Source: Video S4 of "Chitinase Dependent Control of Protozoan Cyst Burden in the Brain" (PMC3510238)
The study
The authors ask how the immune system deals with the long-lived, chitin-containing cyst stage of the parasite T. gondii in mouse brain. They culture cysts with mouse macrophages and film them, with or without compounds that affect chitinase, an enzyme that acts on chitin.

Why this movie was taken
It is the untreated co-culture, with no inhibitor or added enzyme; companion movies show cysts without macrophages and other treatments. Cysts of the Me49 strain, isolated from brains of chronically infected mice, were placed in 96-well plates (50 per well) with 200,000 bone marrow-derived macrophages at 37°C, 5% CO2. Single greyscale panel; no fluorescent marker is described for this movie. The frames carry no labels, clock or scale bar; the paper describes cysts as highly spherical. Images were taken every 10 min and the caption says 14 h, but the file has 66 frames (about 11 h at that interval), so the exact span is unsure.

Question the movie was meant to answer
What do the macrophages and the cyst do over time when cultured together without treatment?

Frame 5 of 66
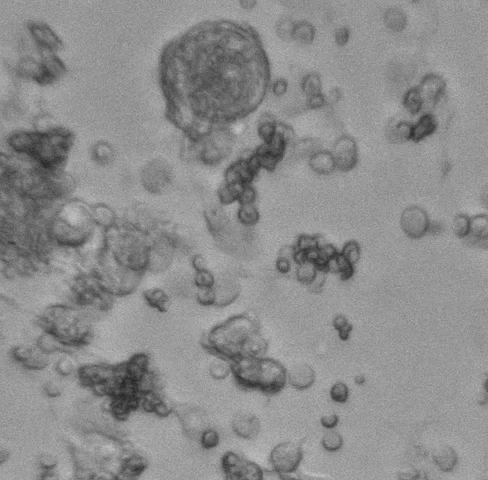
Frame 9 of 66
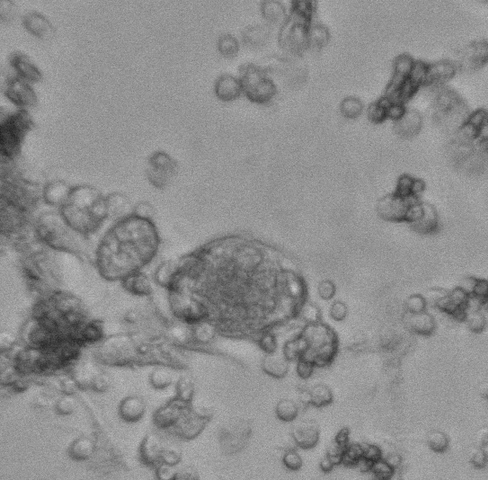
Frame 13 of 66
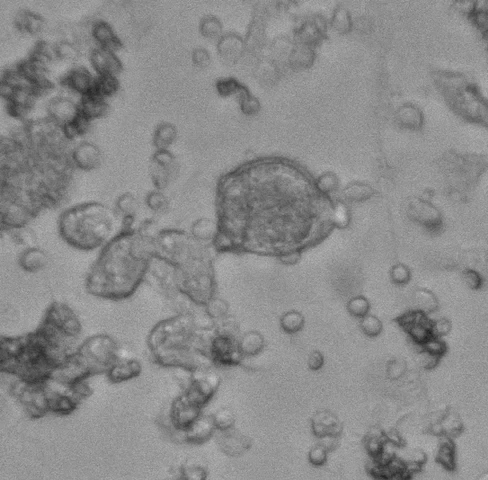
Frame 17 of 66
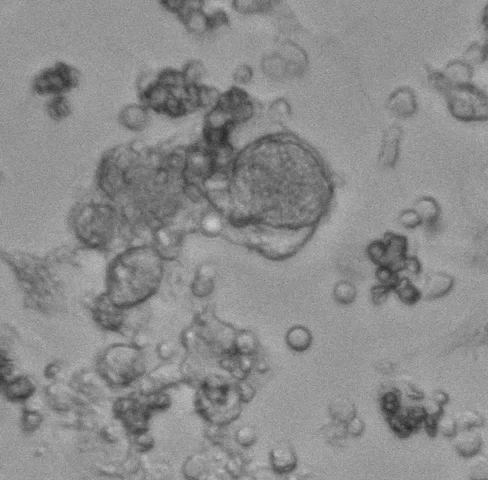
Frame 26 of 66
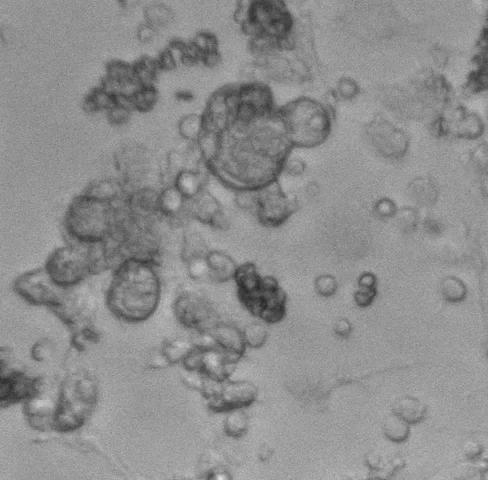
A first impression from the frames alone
A covering layer repeatedly lifts into a clear pouch and closes again while the core stays bounded. Seen: a smooth outer margin separates from the core as a crescent or pouch (clearest at frames 4, 6, 17, 25 and 32), changes side and fits closely again in between, as at frames 15 and 19. The core keeps its own border, and the pouch holds no granular content. Inference: spread macrophages probably form a partly sealed space against the wall, which could concentrate secreted enzymes as osteoclasts or macrophages do on targets too large to engulf (known from other work). Alternatives are a host-cell remnant, a separating outer wall layer, or fluid uptake under a loose membrane. The earlier notes report the pouch with allosamidin but not without macrophages, which favours a cell covering independent of chitinase activity.

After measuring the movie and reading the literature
Immune cells probably wrap the parasite cyst
In one filmed Toxoplasma cyst, clear crescents and round bulges appear at different places around the edge before it breaks up; they are probably parts of macrophages spread over it, and nothing shows that they are sealed digestive pockets.

The tests that would settle the mechanism cannot be run: the filmed cyst carries no membrane, host or wall marker and no fluid, pH or enzyme probe. What follows concerns one cyst in S4 and one cyst in each comparison movie.

Seen: around the granular core a second smooth margin stands off as a crescent at 3 of the 5 cited frames (4, 6, 17). At frame 17 the inner margin lies at about 44 px and the outer at about 76 px; at frame 15 the two lines are about 8 px apart. The space is brighter than the core and close to medium. The other two cited frames, 25 and 32, show round bright bulges, one ending as a sphere outside the cyst; these look like blebs, vacuoles or rounded cells. Frame 19, cited as closed, keeps a wing. With 10-13 minutes between frames and a moving, perhaps turning cyst, repeated lifting and closing of one layer is not shown. An automatic score did not help: several main frames fell within the range of the macrophage-free control, and frame 22 was misscored.

Comparisons: the macrophage-free cyst has no such margin, only a fixed pale lower zone. The allosamidin cyst has a side bulge from about frame 40. Of two cysts with labelled macrophages, S11 shows green crescents against the red core at changing places; S10 resolves no pouch. In the one S11 bulge profiled, green fills the region out to its edge, about 70-108 units against 10 or less in medium. The edge is somewhat brighter than the interior on one ray, so blur could hide a thin gap.

Inferred: spread macrophages are the likely source (about 70%). A sealed digestive space is possible but unsupported (about 10%), and the only labelled bulge profiled speaks against it. A host remnant or outer wall layer remains open (about 22% together). The allosamidin example suggests, from one cyst, that bulging does not need chitinase activity, in line with the authors' statement that macrophage pulling looked similar under inhibitor.

The paper pictures the bulge without comment in the passages read: Fig 4C at 4:53 matches frame 25. It reports macrophages pulling at the wall, and Figs 5 and S5 show macrophages applied to cysts. Sealed compartments are known on dead adipocytes and aggregated LDL; I found no report of them on Toxoplasma cysts. What is left as new is a description of the rim in one cyst. A membrane label with a fluid-phase dye on the same cyst would decide it.

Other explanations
1. Sealed or partly sealed digestive space under macrophages (the suggestion): about 10%. For: clear content; known on other oversized targets (PMC4878183, PMC4813320). Against: no seal, pH or enzyme readout; 1 of 1 profiled labelled bulge is dye-filled.
2. Lifted lamella over open medium, unsealed: about 20%. For: brightness near medium at frames 17 and 31. Against: same labelled bulge.
3. Host-neuron remnant or loose host membrane: about 13%. For: the cysts come from brain, and the margin is present by frame 4. Against: absent in 1 of 1 macrophage-free cysts; not tested by marker.
4. Separating outer wall layer or swelling: about 9%. For: smooth continuous contour, and close double line at frame 15. Against: margin drawn into corners with attached cells (frames 13-16), absent in S2; not tested by marker.
5. Focus or illumination effect: about 5%. For: a fixed pale lower zone in S2. Against: that zone does not change side.
Other: about 3%.

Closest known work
Nearest: PMC3510238 (source; opened in passages, figures viewed): the same movie, macrophages clustering on and pulling at the wall, labelled caps, chitinase polarized to the wall. Left as new: only the description of crescents and bulges at the rim.
PMC4878183 (opened, passages): sealed acidic hydrolytic compartments of macrophages on dead adipocytes too large to engulf. Same: oversized target. Differs: seal, acid and lysosomal enzymes measured there, none here.
PMC4813320 (opened, passages): lysosomal synapse on aggregated LDL; cites fluctuating pH as suggesting compartments open and close. Differs: contact-zone sub-compartments, not large clear pouches.
PMC7159899 (search result only, not opened): microglia and macrophages accumulate during T-cell-started elimination of cysts in brain.

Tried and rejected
Automatic double-margin scoring: does not separate main from control reliably. S10 for a dye-free gap: too blurred. AMCase-null brightfield S7: too crowded and unsharp. S3 with added chitinase: limit reached. Repeated-frame artefact: rejected. Searches found no report of pouches on Toxoplasma cysts or on other oversized parasite or fungal targets; titles and abstracts only.

